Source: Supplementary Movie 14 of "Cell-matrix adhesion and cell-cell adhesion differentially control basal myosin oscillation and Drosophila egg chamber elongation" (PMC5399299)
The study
The authors image the basal side of the follicle cells, the single-layered epithelium around the germline of the fly egg chamber, and test what cell-matrix and cell-cell adhesion do to myosin II there. One tool is LARIAT, an optogenetic system in which blue light traps GFP-tagged proteins in clusters.

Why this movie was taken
It is the no-LARIAT control for a companion movie of LARIAT-expressing cells. Dissected, live egg chamber; one representative wild-type follicle cell with its neighbours. All E-cadherin is GFP-tagged (E-cadherin-GFP, cell-cell adhesion); MyoII-mCherry labels the myosin II regulatory light chain. Left panel: merge, E-cadherin green, MyoII red; middle: E-cadherin alone, white; right: MyoII alone, white. Confocal, basal focal plane about 1 µm beneath the basal surface. The 488 nm laser both images GFP and gives the pulsed blue light, every 30 s. Printed clock 0' to 20' (minutes), 41 frames. Scale bar 5 µm.

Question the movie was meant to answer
Without LARIAT, what do E-cadherin and basal myosin II do, in amount and in position, during repeated blue light?

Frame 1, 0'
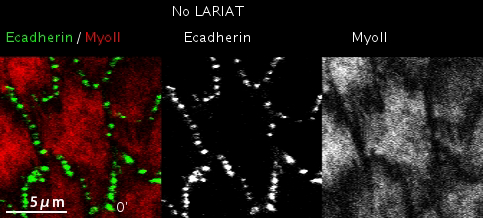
These follicle cells form the single-layered epithelium around the germline, seen just inside the basal face that rests on the basement membrane. E-cadherin binds neighbour to neighbour through homophilic contacts and, via catenins, links them to actin. Myosin II pulls on actin; in other work on egg chambers of stages 9–10, basal myosin rises and falls in cycles of several minutes on parallel actin bundles anchored to the matrix, squeezing the chamber so that it elongates. LARIAT would trap E-cadherin-GFP in clusters under blue light. These cells lack it, so this movie tests what the same light pulses and the cells' own rhythm do by themselves.

At the start, E-cadherin already sits in separate puncta strung along the cell borders, rather than in a continuous belt like the apical adherens junction. Clustering of this kind is therefore the native state here and not a product of LARIAT. MyoII fills the central cell's interior as a broad, grainy pool, thin toward one corner and low along the borders. Sharp fibres are not resolved, so part of the signal may be cytoplasmic regulatory light chain. Neighbours differ in MyoII level, which would fit cells at different phases of a cycle, but one frame cannot show that.

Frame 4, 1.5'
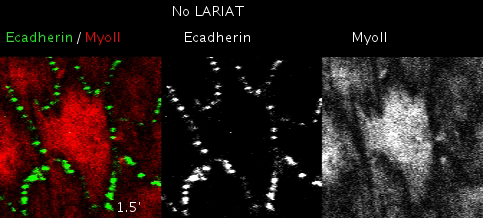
The central cell is loading its basal cortex with myosin II and shortening as it does so. Its MyoII signal climbs at each 30-second step from 0' to 1.5', becomes denser through the interior, and spreads into the tapering lower end of the cell. Meanwhile the upper-left neighbour dims and the left one weakens slightly. Opposite changes in adjacent cells argue against a uniform effect of the light, and they support the earlier suggestion that cells are at different phases of their own cycles. In other work on this tissue, Rho1 at the basal junctions stays constant while Rho kinase pulses medially and phosphorylates the regulatory light chain, so that minifilaments assemble on basal actin (PMC5865161); that is probably happening here, although a local tilt in focus could contribute.

E-cadherin stays in discrete border puncta, but the puncta of the cell's upper border step about half a micrometre toward those of its lower border, which barely move, while the cell's width holds. Contraction along one axis is what parallel basal bundles would produce. Myosin can therefore rise, and the cell shorten, without visible E-cadherin reclustering.

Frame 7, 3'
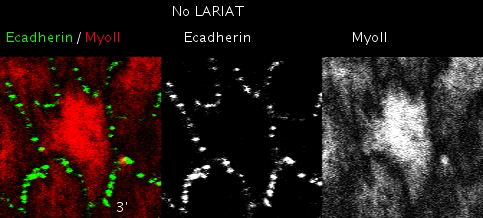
The central cell is still loading basal myosin II and is now gathering it into its core. MyoII grows denser through the middle from 1.5' to 3', while the arm toward the left neighbour thins and dims. The E-cadherin puncta beside that arm move little, although the upper and lower borders draw slightly closer, so the cell keeps shortening along its length as myosin is redistributed. Either the actomyosin network is contracting inward, or minifilaments are assembling centrally while disassembling in the arm; these frames cannot separate the two.

The upper-right neighbour, dim at 1.5', switches on from 2' and brightens stepwise, mostly in its upper part, while the left neighbour keeps fading. These staggered changes under the same light strengthen the case for cell-autonomous pulses, probably of Rho kinase activity.

A small MyoII spot beside the E-cadherin cluster at the lower-right junction also brightens, perhaps a local junctional focus. E-cadherin otherwise keeps its punctate pattern, with no progressive clustering.

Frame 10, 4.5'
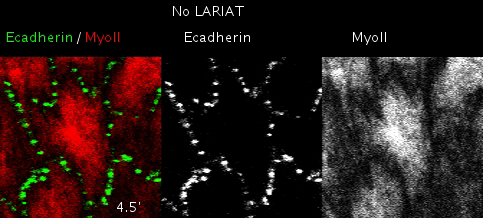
The central cell has passed its myosin peak and is starting to unload its basal cortex. MyoII is near maximum at 3', slips at 3.5', then falls clearly at 4' and 4.5', first in the upper and right parts, leaving one dense patch left of centre. Bleaching or a general light effect cannot explain this, because the upper-right neighbour keeps brightening and the cell below also rises. The likely cause is that myosin phosphatase activity now outweighs Rho kinase, so minifilaments come apart and myosin returns to the cytoplasm; in other work on this tissue, phosphatase gathers at the medial myosin about a minute behind it and shuts the pulse off (PMC5865161). The uneven loss suggests local disassembly more than a network pulled evenly inward.

The MyoII spot at the lower-right junction is gone by 4.5', while the E-cadherin cluster beside it persists, so the focus was transient and that cluster does not need it. E-cadherin elsewhere keeps its puncta. The outline holds the length it reached during loading, about a tenth shorter than at 0', so the cell does not yet relengthen as its myosin falls.

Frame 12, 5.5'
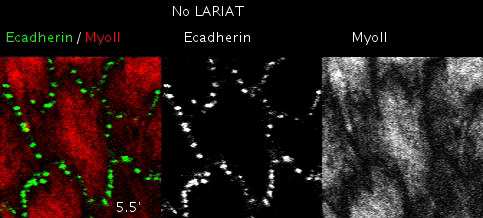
The central cell keeps unloading basal myosin II. Its dense patch left of centre fades at 5' and again at 5.5', leaving a weaker oblique band toward the tapering lower end. Loss at the core with no matching gain elsewhere in the cell fits minifilament disassembly, probably with phosphatase outpacing Rho kinase, better than myosin merely moving sideways. The upper-right neighbour also starts to decline, its MyoII shrinking back to the upper part, whereas the left neighbour brightens and the cell below stays loaded, so the cells remain out of phase under the same light.

On the left border, a thin MyoII streak sharpens and ends at an E-cadherin cluster, which brightens and now partly overlaps MyoII. It may be an actomyosin bundle anchored at or running past that junction; overlap alone cannot show pulling or recruitment. This is one local change: E-cadherin elsewhere keeps its spaced puncta. The part of the lower border nearest the core begins to step outward, so the cell may be starting to relengthen, one to two minutes after its myosin began to fall.

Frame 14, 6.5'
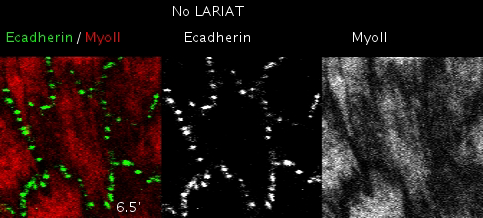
The central and upper-right cells are now both emptying their basal cortex of myosin II. The upper-right cell, which switched on near 2', loses MyoII sharply at 6' and 6.5', one to two minutes behind the central cell's decline. A similar rise and fall, shifted in time, fits each cell running its own pulse. The left and lower neighbours brighten or stay high under the same light, so bleaching cannot explain the loss.

As the central cell's dense pool thins, faint oblique streaks along the cell's length appear within it. The remaining myosin probably sits on parallel basal actin bundles that outlast the pulse, with the diffuse fraction having masked them earlier; the noise leaves single fibres uncertain.

E-cadherin keeps its border puncta, but those of the central cell's lower border move away from its upper border faster than the field drifts. The cell is thus relengthening slightly along the streaks, which fits basal bundles losing tension as myosin leaves. On the left border, the MyoII overlap at the bright E-cadherin cluster lessens by 6.5' while the cluster persists, so that overlap was brief and does not show stable recruitment.

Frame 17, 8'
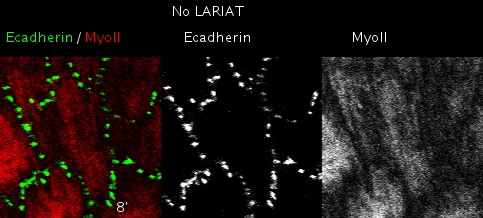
The central cell keeps slowly unloading basal myosin II, and its outline goes on relaxing. From 6.5' to 8' its interior dims to a low, leaving oblique streaks that are probably myosin on surviving basal actin bundles. All borders step together between 7.5' and 8', a shift of the whole field, but within that the E-cadherin puncta of the upper and lower borders keep separating, so the cell has regained much of the length it lost during loading. That direction fits basal bundles losing tension, though a relaxing upper-left neighbour, which also loses MyoII, could pull instead. Several upper puncta also become clearer, so a small focus change may contribute.

The left neighbour stays strongly loaded, while the cell below weakens and the upper-right cell remains low; the pulses stay out of step.

At the upper-left junction, a small MyoII spot appears at the end of an elongated E-cadherin cluster at 7.5' and remains at 8'. This could be another brief junctional focus. E-cadherin otherwise remains in separate border puncta, without progressive clustering under the light.

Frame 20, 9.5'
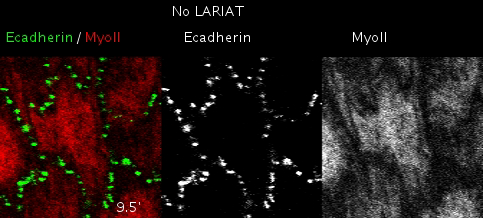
The central cell fires a second basal myosin II pulse. Its MyoII climbs from 8.5' to 9.5', first along the middle oblique band, then across the right side and the arm toward the left neighbour. The first peak was near 3', so a repeat on this scale fits the cycles of several minutes known from other egg chambers and rules out bleaching as the cause of the earlier loss. Myosin probably reassembles on surviving basal actin as Rho kinase again outweighs phosphatase.

The outline responds as it did in the first rise: E-cadherin puncta of the upper-left and lower borders step toward each other by about 0.3 µm in total, reversing the lengthening seen by 8'. Shortening along the streaks each time MyoII rises strengthens the view that basal bundles pull these borders, although the cell below, now losing MyoII, may also be yielding.

The upper-right cell reloads from 9', mostly in its upper part. The upper-left junctional MyoII spot fades, while E-cadherin stays punctate without progressive clustering.

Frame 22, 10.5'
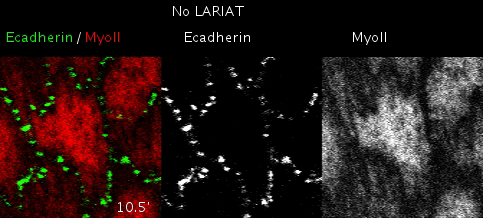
The central and upper-right cells are both building strong basal myosin II pulses. Central MyoII rises at 10' and again at 10.5', most densely along its oblique middle, and the upper-right cell fills in more steeply. The left neighbour fades after staying loaded for minutes, so the same light again accompanies opposite changes. Adjacent cells now rise together, whereas their first pulses were offset; independent cycles drifting into overlap could explain this, as could mechanical coupling, and one coincidence cannot decide.

The upper-right cell's MyoII stops at a faint row of E-cadherin puncta. What I called its "upper part" is therefore probably a whole cell, with a separate, myosin-poor neighbour below.

MyoII remains low beside the border between the two loaded cells, suggesting a medial basal pool rather than junctional recruitment. The central cell keeps shortening, its lower-border E-cadherin puncta stepping toward the core by roughly another 0.3 µm while the upper border holds, so contraction continues with the myosin gain. The unloading cell below may yield as well. Some puncta on the right and upper borders dim, possibly through slight focus drift, but the pattern stays punctate.

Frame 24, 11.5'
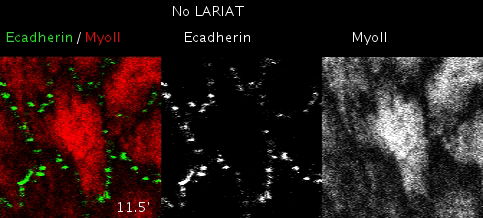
The central cell carries its second basal myosin II pulse toward a peak and repeats the pattern of the first. MyoII grows denser in the core and fills the tapering lower end by 11', while the arm toward the left neighbour empties, clearly so by 11.5'. The E-cadherin puncta around that arm shift only slightly, so myosin again concentrates inside a nearly fixed outline. The repeat suggests an organised process, perhaps network flow toward the core or Rho kinase activity shifting within the cell, with disassembly in the arm.

The myosin-poor cell below the upper-right one now loads strongly on its own side of the faint E-cadherin row, supporting the view that these are two cells. The upper-left neighbour also brightens while the left and bottom-right cells fade, so pulses remain staggered under the same light.

The bright E-cadherin cluster on the left border weakens and breaks up at 11.5', opposite to light-driven clustering; other puncta dim too, so focus may contribute.

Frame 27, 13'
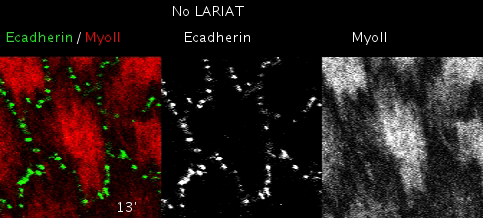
The central cell has passed its second myosin II peak and is unloading again. MyoII begins to fall at 12' and is clearly lower by 13', first in the upper part, while a core and the tapering lower end stay loaded and oblique streaks reappear. Peaks near 3' and 11.5' put this cell's cycle at eight to nine minutes, close to the seven or so reported for this tissue (PMC5865161). Dimming from one end again suggests disassembly spreading through the cell, probably as phosphatase overtakes Rho kinase, with myosin on basal bundles lasting longest.

The upper-left neighbour loads steeply meanwhile, its MyoII ending in finger-like streaks short of the E-cadherin border, as expected for a medial pool on parallel bundles. The upper-right cell fades by 13', so bleaching cannot explain the pattern.

E-cadherin puncta brighten together along many borders at 12', so the general dimming at 11.5' was mainly focus. The bright left-border cluster, however, does not re-form: that stretch regains its signal as several smaller puncta, so E-cadherin there has spread along the border, the reverse of light-driven clustering. The outline holds its short length as myosin starts to leave.

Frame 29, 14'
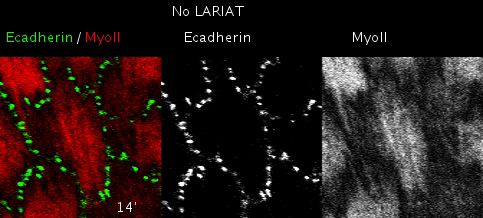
The central cell keeps unloading its second basal myosin II pulse, exposing the scaffold beneath it. MyoII drops at 13.5' and again at 14', and the dense core resolves into several oblique streaks along the cell's length. The same sequence followed the first pulse, which strengthens the view that the diffuse myosin leaves first, probably through dephosphorylation and minifilament disassembly, while a fraction on parallel actin bundles persists.

The two loaded cells on the right also dim, whereas the left neighbour and the cell below brighten, the latter steeply by 14'. Neighbours on opposite sides are thus exchanging loaded and unloaded states under the same light, which bleaching cannot produce. Below the still-loaded upper-left cell, thin MyoII streaks sharpen near the left border, probably basal bundles, though which cell owns them is unclear.

E-cadherin puncta shift slightly and the dense lower-left row looks less clumped, with no progressive clustering. The central outline still shows no clear relaxation despite the myosin loss.

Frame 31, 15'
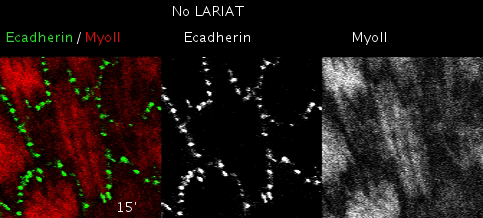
The central cell nears the low phase of its second pulse, leaving mainly a bundled fraction of basal myosin II. Its MyoII falls again at 14.5' and 15', and separate, roughly parallel streaks now run from the upper part into the tapering lower end. The streaks stand out more as the whole cell dims, so myosin is lost faster between actin bundles than on them, perhaps because minifilaments on bundled actin turn over more slowly; fibre-level turnover is not resolved here.

The right-hand cells empty too, the upper one most steeply, and both are faint by 15'. The left neighbour brightens and the cell below stays strongly loaded, so unloading remains specific to certain cells under the shared light. The upper-left cell is still high but starts to weaken.

E-cadherin puncta persist along the borders despite this loss. All borders drift the same way, but the lower border moves farther than the upper one, so the central cell begins to relengthen by roughly 0.15 µm or more, two to three minutes after its myosin began to fall. The pull of the loaded cell below could help.

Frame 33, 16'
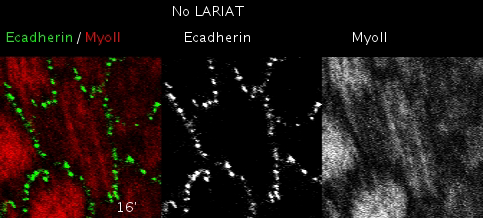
The central cell reaches the low phase of its second pulse, with little more than its bundled basal myosin II left. MyoII thins further at 15.5' and 16', leaving a few narrow oblique streaks separated by wider dark gaps. This agrees with the myosin between bundles leaving first, though the streaks themselves now weaken too.

The upper-left cell follows the same course: its dense MyoII pool fades clearly by 16' and parallel streaks appear in its place. A second cell exposing bundles as it unloads suggests a general sequence, probably dephosphorylation dispersing a diffuse pool laid over longer-lived actin bundles. A thin streak continues from it along the left border; its owner remains unclear.

The left neighbour meanwhile loads strongly, and the cell below stays high, its MyoII filling a smoother, rounder medial area well inside its E-cadherin border.

E-cadherin puncta on all borders step together between 15.5' and 16', a shift of the whole field. Relative to one another, the upper and lower borders of the central cell keep separating, by 0.2 µm or more since 15', so the cell relaxes along its streaks as myosin leaves, as it did after the first pulse. No progressive clustering appears.

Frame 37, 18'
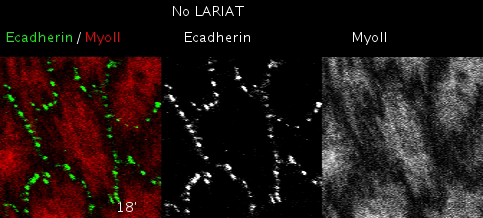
The central cell starts a third basal myosin II pulse on the scaffold left by the second. Its MyoII stays low through 17', with two main streaks persisting, then climbs at 17.5' and 18' as the dark gaps between them fill in. This reverses the unloading sequence: probably Rho kinase again outweighs phosphatase, adding minifilaments on and between surviving actin bundles. The second rise began near 8.5', so the roughly eight- to nine-minute rhythm holds.

The upper-right cell reloads from 17', and its MyoII again stops at the faint E-cadherin row, beyond which the neighbour stays dark. It rises with the central cell as it did near 10.5'; that repeat makes coupling more plausible, but similar periods would also suffice. The left and lower neighbours unload meanwhile, so bleaching or a common light response cannot explain these changes.

E-cadherin remains in separate border puncta with only small shifts and flicker, and the central outline has not clearly shortened yet.

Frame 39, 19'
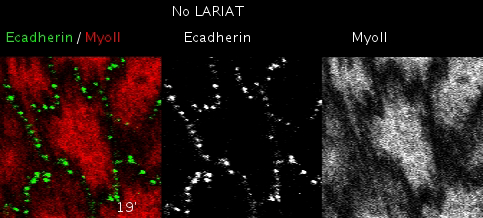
The central cell drives its third basal myosin II pulse steeply upward, with MyoII climbing at 18.5' and again at 19' until the separate streaks merge into one dense medial pool that widens toward the left neighbour. Minifilaments are probably filling the gaps between actin bundles faster than phosphatase can remove them. The upper-left cell reloads too, about seven minutes after its previous rise, and the upper-right cell intensifies, while the left neighbour and the cell below keep fading. Neighbours loading together again leave coupling possible but unproven.

The outline now responds: E-cadherin puncta on the border with the cell below step toward the central cell's core, while those on its upper and left borders stay almost still, so drift cannot explain it. Contraction of the central cell, yielding of the unloading cell below, or both would fit.

E-cadherin puncta between the central and upper-right cells dim, much as at 10.5' when both were loading. Contraction may tilt that border out of focus; real loss of E-cadherin is not shown, and there is no progressive clustering.

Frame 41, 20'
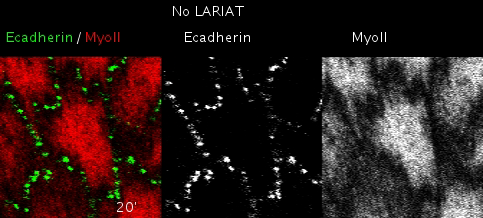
The central cell carries its third basal myosin II pulse to its densest state yet in this rise, and keeps shortening. MyoII strengthens through the core at 19.5' and 20', while the tapering end stays loaded and the arm toward the left neighbour, which loaded only weakly this time, dims slightly. Coming about 8.5 minutes after the 11.5' peak, this fits the same rhythm, although the movie ends before a decline could confirm the peak. The upper-left cell is still loading. The upper-right cell has levelled off and slips slightly by 20', so it seems to peak just before the central cell, whereas in the first pulse it peaked after it.

E-cadherin puncta on the lower border step further toward the core while the upper border barely moves. Since 18' the cell has lost roughly a tenth of its length, as in both earlier pulses, through its own contraction, yielding of the myosin-poor cell below, or both. Puncta beside the upper-right cell recover slightly at 19.5' and dim again as central MyoII keeps rising, so focus or flicker explains their dimming better than the contraction-driven tilt I suggested.

Over 20 minutes, repeated blue light without LARIAT thus leaves E-cadherin punctate at the borders, though its total signal is about a third dimmer than at 0', while medial basal myosin keeps cycling.

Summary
Follicle cells assemble myosin II on basal actin in recurrent pulses, while E-cadherin joins neighbours through puncta along their borders. The central cell loads MyoII from 0', peaks near 3' and unloads to about 8'. It reloads from 8.5', peaks near 11.5', and falls to a low around 16–17'. A third rise starts at 17.5' and is still climbing at 20', giving a rhythm of about eight to nine minutes. During each rise MyoII concentrates in the cell's core; during each fall the dense pool thins and oblique streaks, probably basal actin bundles, appear. In other work, Rho kinase and myosin phosphatase set this balance while Rho1 stays steady (PMC5865161); none is imaged here. Neighbours pulse too, but often out of step: at 15' the left, upper-left and lower cells are loaded while the right-hand cells are nearly empty. The central cell contracts with every pulse: its upper and lower borders approach by roughly 0.7–0.9 µm, about a tenth of its length, while its width holds. It relengthens only after MyoII has been falling for about two minutes (from near 5' and 14.5').

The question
Without LARIAT, E-cadherin stays in separate border puncta under repeated blue light. It moves only with the breathing of the cell and drift of the field, and does not cluster; one bright left-border cluster splits into smaller puncta at 11.5–12' and does not re-form. In amount, total E-cadherin signal falls by about a third over 20', mostly gradually and most on the lower borders. Bleaching and focus probably account for much of this, but a small real loss cannot be excluded; in the LARIAT companion the fall over the same time is about three quarters. Basal MyoII keeps cycling in amount, with similar lows near 8' and 17' and no sustained rise or loss. It stays mainly medial and low along the borders; brief junctional spots near 3', 5.5' and 8' were exceptions. The first peak was somewhat higher than the second, and the third is incomplete. This is one cell with its neighbours, and no unilluminated cells are shown, so a subtle effect of light on the rhythm remains possible.

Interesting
First, unloading leaves MyoII on streaks (central cell near 8' and at 13–17', upper-left cell at 16'). Gaps fall to about two-thirds of streak brightness by 15.5', then the streaks weaken too. Myosin on bundles may turn over more slowly than the pool between them. I am fairly sure of the sequence, less of the cause. Imaging F-actin alongside MyoII, with FRAP on and between bundles, would test it.

Second, in the first two pulses the central cell's arm toward the left neighbour loads and then empties one to two minutes before the core peaks; in the third the arm barely loads. In other work, Rho kinase spreads inward from the junctions while myosin itself hardly diffuses sideways (PMC5865161), so a travelling zone of assembly is likelier than myosin sliding inward. Tracking actin speckles with a Rho kinase reporter would separate them.

Third, the upper-right cell peaks after the central cell in the first pulse (4.5' against 3'), with it near 11.5', and probably just before it at 19–20'. Two independent rhythms, about seven to eight and eight to nine minutes long, would slide past each other this way, so their shared rises need no coupling; my confidence is moderate. Cross-correlating many neighbour pairs, then ablating or optogenetically relaxing one cell, would test it.

